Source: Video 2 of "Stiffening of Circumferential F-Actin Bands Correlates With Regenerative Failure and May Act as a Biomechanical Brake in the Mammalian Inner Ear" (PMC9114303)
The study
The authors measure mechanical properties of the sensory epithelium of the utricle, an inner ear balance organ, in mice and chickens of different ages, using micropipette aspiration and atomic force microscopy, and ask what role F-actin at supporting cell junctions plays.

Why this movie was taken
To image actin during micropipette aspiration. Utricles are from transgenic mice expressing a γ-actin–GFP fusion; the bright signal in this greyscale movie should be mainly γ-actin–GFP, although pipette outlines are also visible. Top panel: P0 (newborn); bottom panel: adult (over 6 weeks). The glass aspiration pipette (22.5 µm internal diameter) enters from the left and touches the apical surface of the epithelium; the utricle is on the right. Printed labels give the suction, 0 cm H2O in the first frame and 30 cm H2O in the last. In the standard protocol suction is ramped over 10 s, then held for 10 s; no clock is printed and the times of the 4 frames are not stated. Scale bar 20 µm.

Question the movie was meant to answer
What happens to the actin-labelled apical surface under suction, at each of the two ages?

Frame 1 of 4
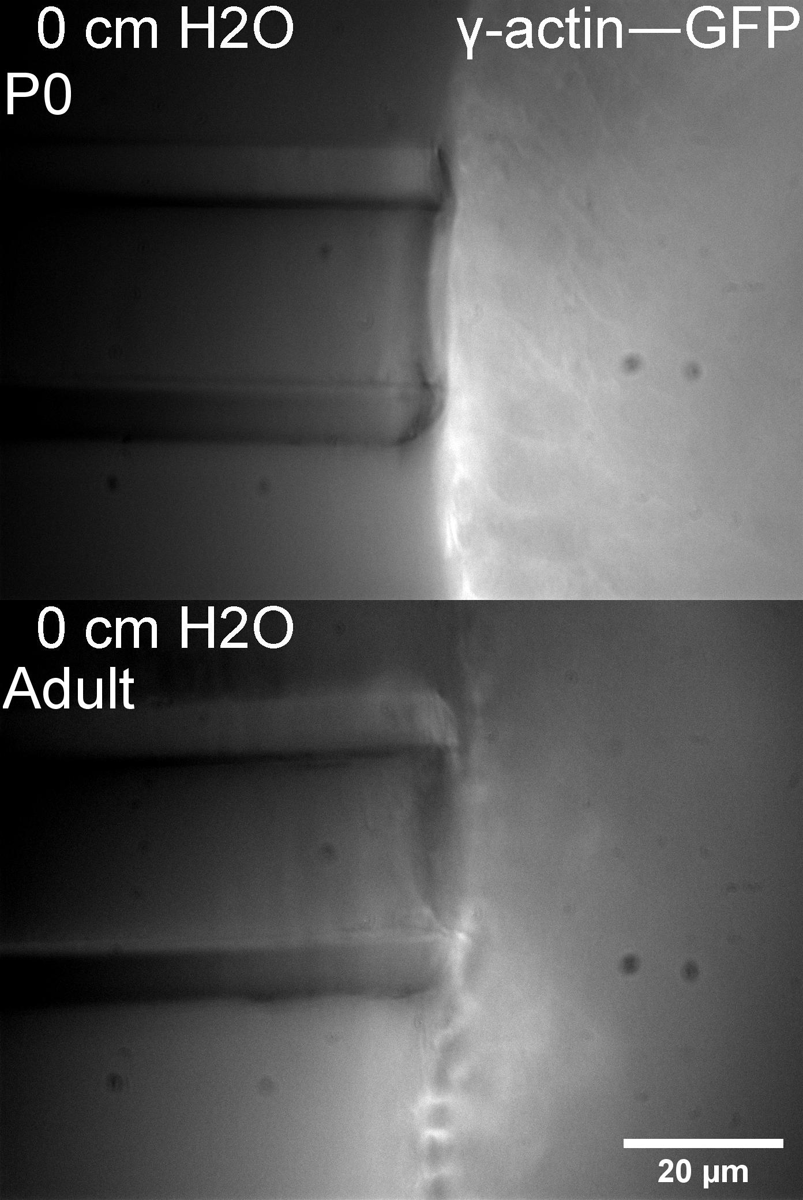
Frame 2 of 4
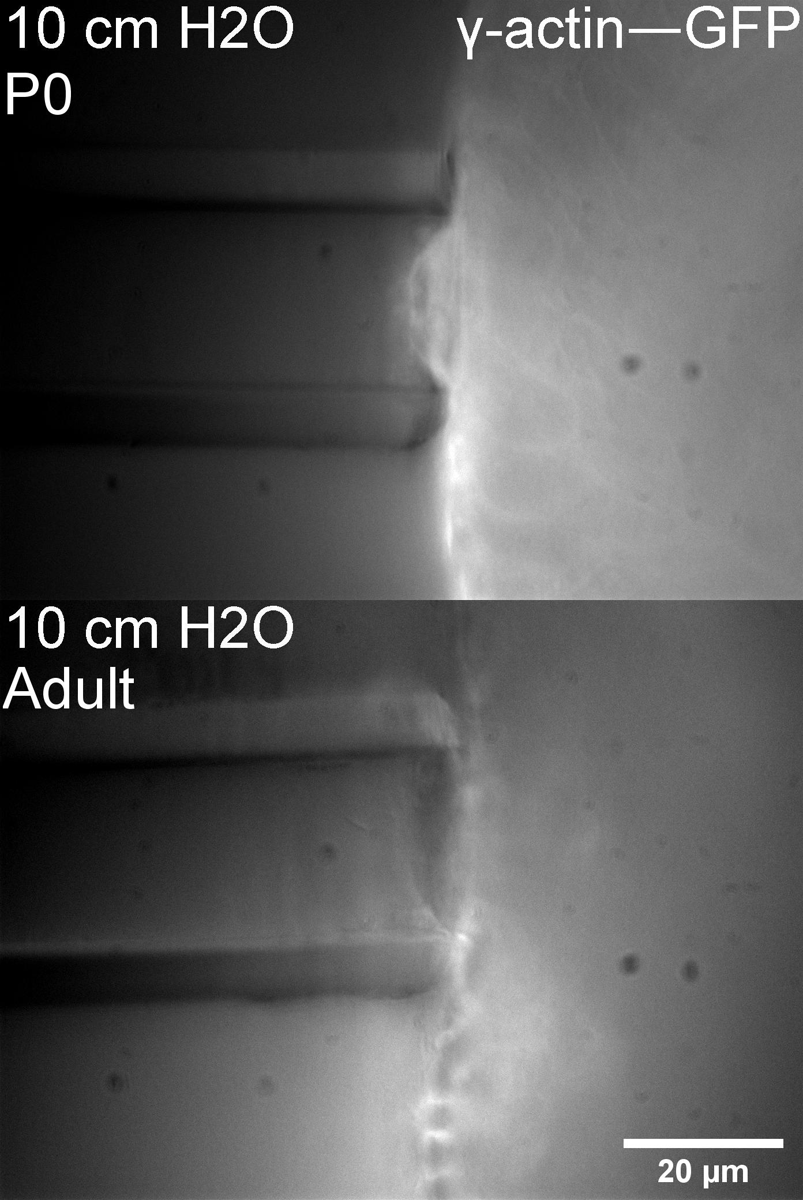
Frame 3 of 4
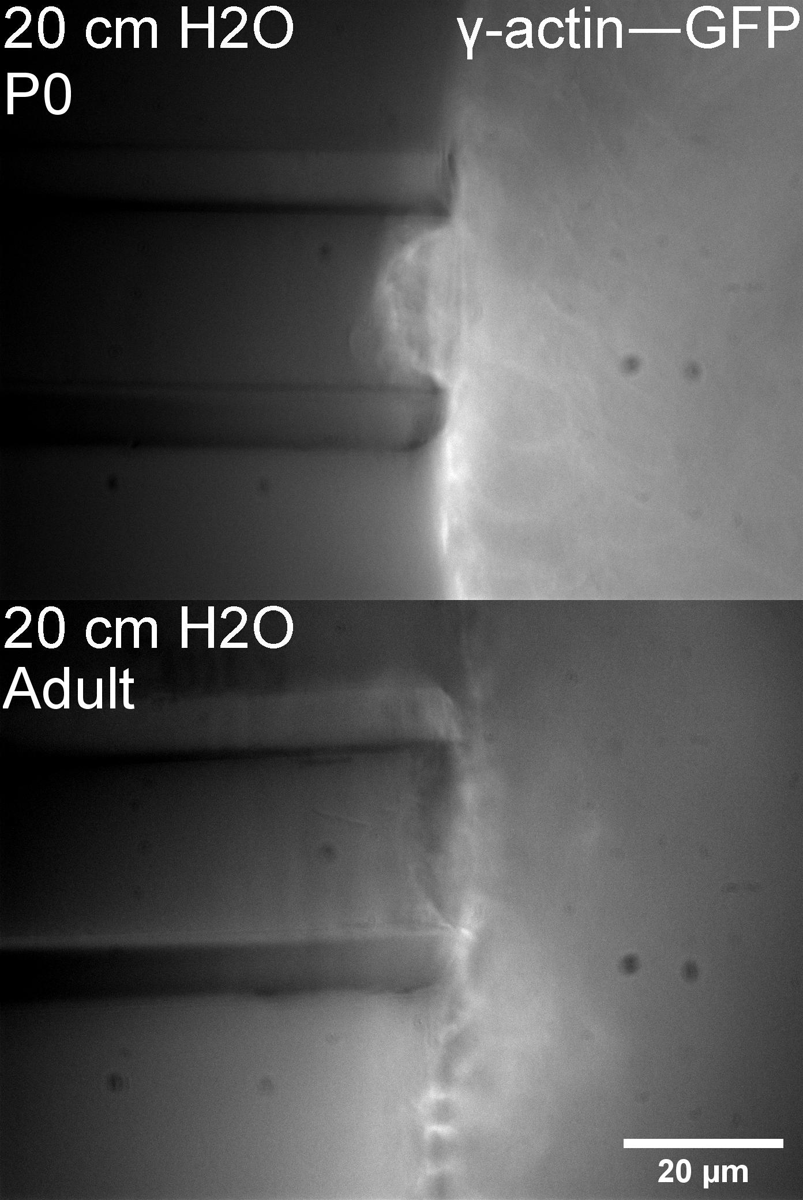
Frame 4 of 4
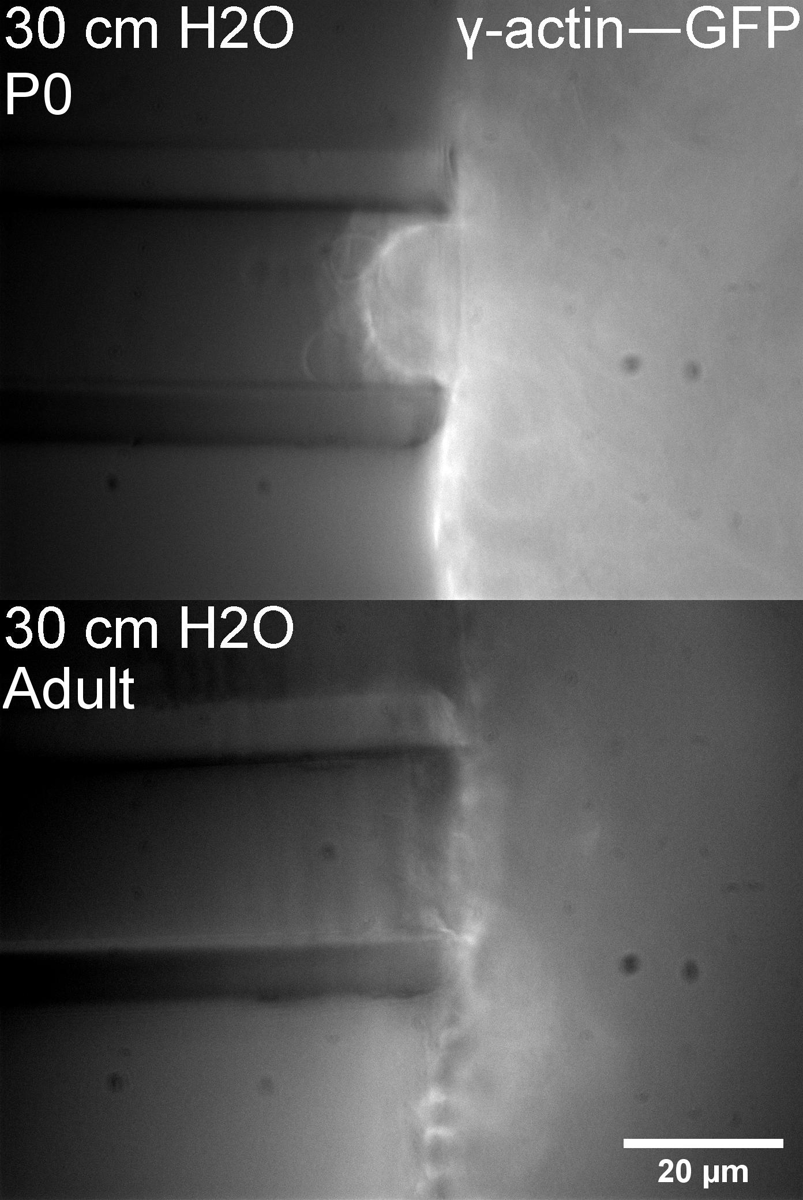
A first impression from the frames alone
Newborn apical membrane probably separates from its cortex as blebs while the actin-bearing sheet stays connected. Seen: one faint rounded outline lies about 5 µm ahead of the adjacent actin edge at 20 cm H2O. At 30 cm an outline on that flank reaches about 10 µm and at least two more contours are present, one a nearly complete ring 5–6 µm across. The bright actin edge behind them shows no obvious gap. Known: aspiration can detach membrane from cortex in other cells. Inference: in newborn cells membrane-cortex attachment gives way before junctions or the apical actin network, so the blebs and the dome report two different mechanical limits. Dome-depth readings must follow the actin edge, because an unlabelled outline could include the blebs. The contours could also be out-of-focus dome, hair bundles or an extruded cell.

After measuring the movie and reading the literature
Suction raises blebs ahead of actin-rich cell surface
In the two newborn mouse balance-organ recordings available, suction makes small clear bubbles, very probably cell membrane, swell ahead of the main surface layer (the bright actin layer in one recording), a behaviour already known from single cells and visible but not discussed in the authors' own figures.

What could not be tested comes first. There is no membrane dye, no z-stack, no linker or junction manipulation and no release of suction, so the cause of these outlines, and any claim that membrane attachment fails before junctions, stays open. The sample is two newborn recordings, one pull each.

Within that limit, the outlines are real. At 20 cm H2O one curve stands 4.5-4.8 µm ahead of the actin dome; at 30 cm the outline on that flank is about 7.5-10 µm ahead and a ring about 6 µm across has appeared on the other. A profile detector fires in 0, 0, 5 and 27 of 32 rows across the four frames, though the last number includes dome edge and pipette wall. The 20 cm outline is faint: its ends are no stronger than background peaks, and a dust speck alone reaches 8 sd.

Video 1, a DIC pull, shows how such outlines arise. The surface bulges smoothly; as suction reaches about 30 cm, two buds appear on the leading line before a recording jump, and two more are resolved at or after it. They swell for seconds at constant suction, seated on a dark line that itself advances. Smooth spheres that grow from an attached base are very probably blebs, not hair bundles, debris or another focal level. An automated count of second contours was unreliable early on, firing on the blurred wall before any suction, so the dating rests on the images.

The actin rim stays continuous around the newborn dome. That suits membrane lifting from cortex, but blur could hide a small tear, and a thin new cortex could coat the blebs: their rims show in the GFP movie, as do the pipette walls.

Blebbing is not shown to be a newborn property. The adult panel has no closed ring by eye, but the detector is not clean there, and adult Figure 3C contains a rounded contour much like a bleb.

The paper does not mention blebs in the passages searched, yet Figure 1C' and Movie 1 show them. Its depth marks stop behind the outlines in both Figure 1C' and 3C, so the worry about inflated depths appears met in the examples.

Single cells under aspiration are known to deform their cortex, detach membrane and re-coat the bleb (PMC4769141), with linkers setting the threshold (PMC4255193). Only the setting, an intact inner-ear epithelium, is left as new. Membrane dye with z-stacks, then release, would decide the mechanism.

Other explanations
Other focal levels of the actin dome: about 3%; against, buds nucleate on the surface line and grow in Video 1, with several centres of curvature. Hair bundles: about 2% for round contours; bundles are straight rods in Fig 3C and the adult panel, though a line inside the upper ring may be one. Extruded cells or debris: about 3%; they arise within a second or two and stay attached, but no nuclear or marker test exists. Focus or optical artefact: about 2%; the frame 107-108 jump, refocus and pipette drift of up to about 6 px are real, but two buds precede the jump. Within the bleb reading, local cortex rupture instead of linker detachment: 30-40%, undecided. Unhealthy cells after overnight culture: cannot be excluded as a cause of easy blebbing.

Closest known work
Nearest: PMC4769141 (passages opened): in aspirated single cells the actin cortex deforms, membrane then detaches as a bleb, and a new cortex can form at its edge; about 85% of control stem cells blebbed, and actin-GFP made blebs rarer and hard to see in fluorescence. Same: the sequence and the actin-GFP caution. Differs: isolated cells. PMC4255193 (passages opened): detachment pressure 0.15 kPa in stem cells, 0.71 kPa after differentiation, tied to ERM linkers. Differs: isolated rounded cells, linkers manipulated. PMC3011006 (not opened, abstract opening): micro-aspiration of Xenopus tissue; excerpt does not mention blebs. PMC9114303 is the source. Left as new: only the setting, an intact inner-ear epithelium with several blebs on one actin-bearing dome; no paper on this found, in an open-access title and abstract search only.

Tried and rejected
Full-ring fit, upper flank, frame 4: locked on a small circle (3.8 sd), so ring size is hand-read. Arc fit, frame 4: caught the dome edge. Cytosolic actin-GFP inside blebs: ratio to frame 1 about 1.11-1.25 inside against 1.06-1.09 outside, but bleb-free rows nearer the dome rise as much or more, so no conclusion. Automated second-contour count in Video 1: 18-20 of 27 rows at 0-4 s are false positives from the blurred double wall; it falls to 0 by 10.2-10.4 s, then rises to 7 (11.0 s), 17 (12.0 s) and 23 (20 s), so it supports growth after 10.4 s only alongside the images, and cannot date the onset or exclude blebs before suction. Age difference: not supported; adult detector not clean, adult dome shallower, Fig 3C has a bleb-like contour.

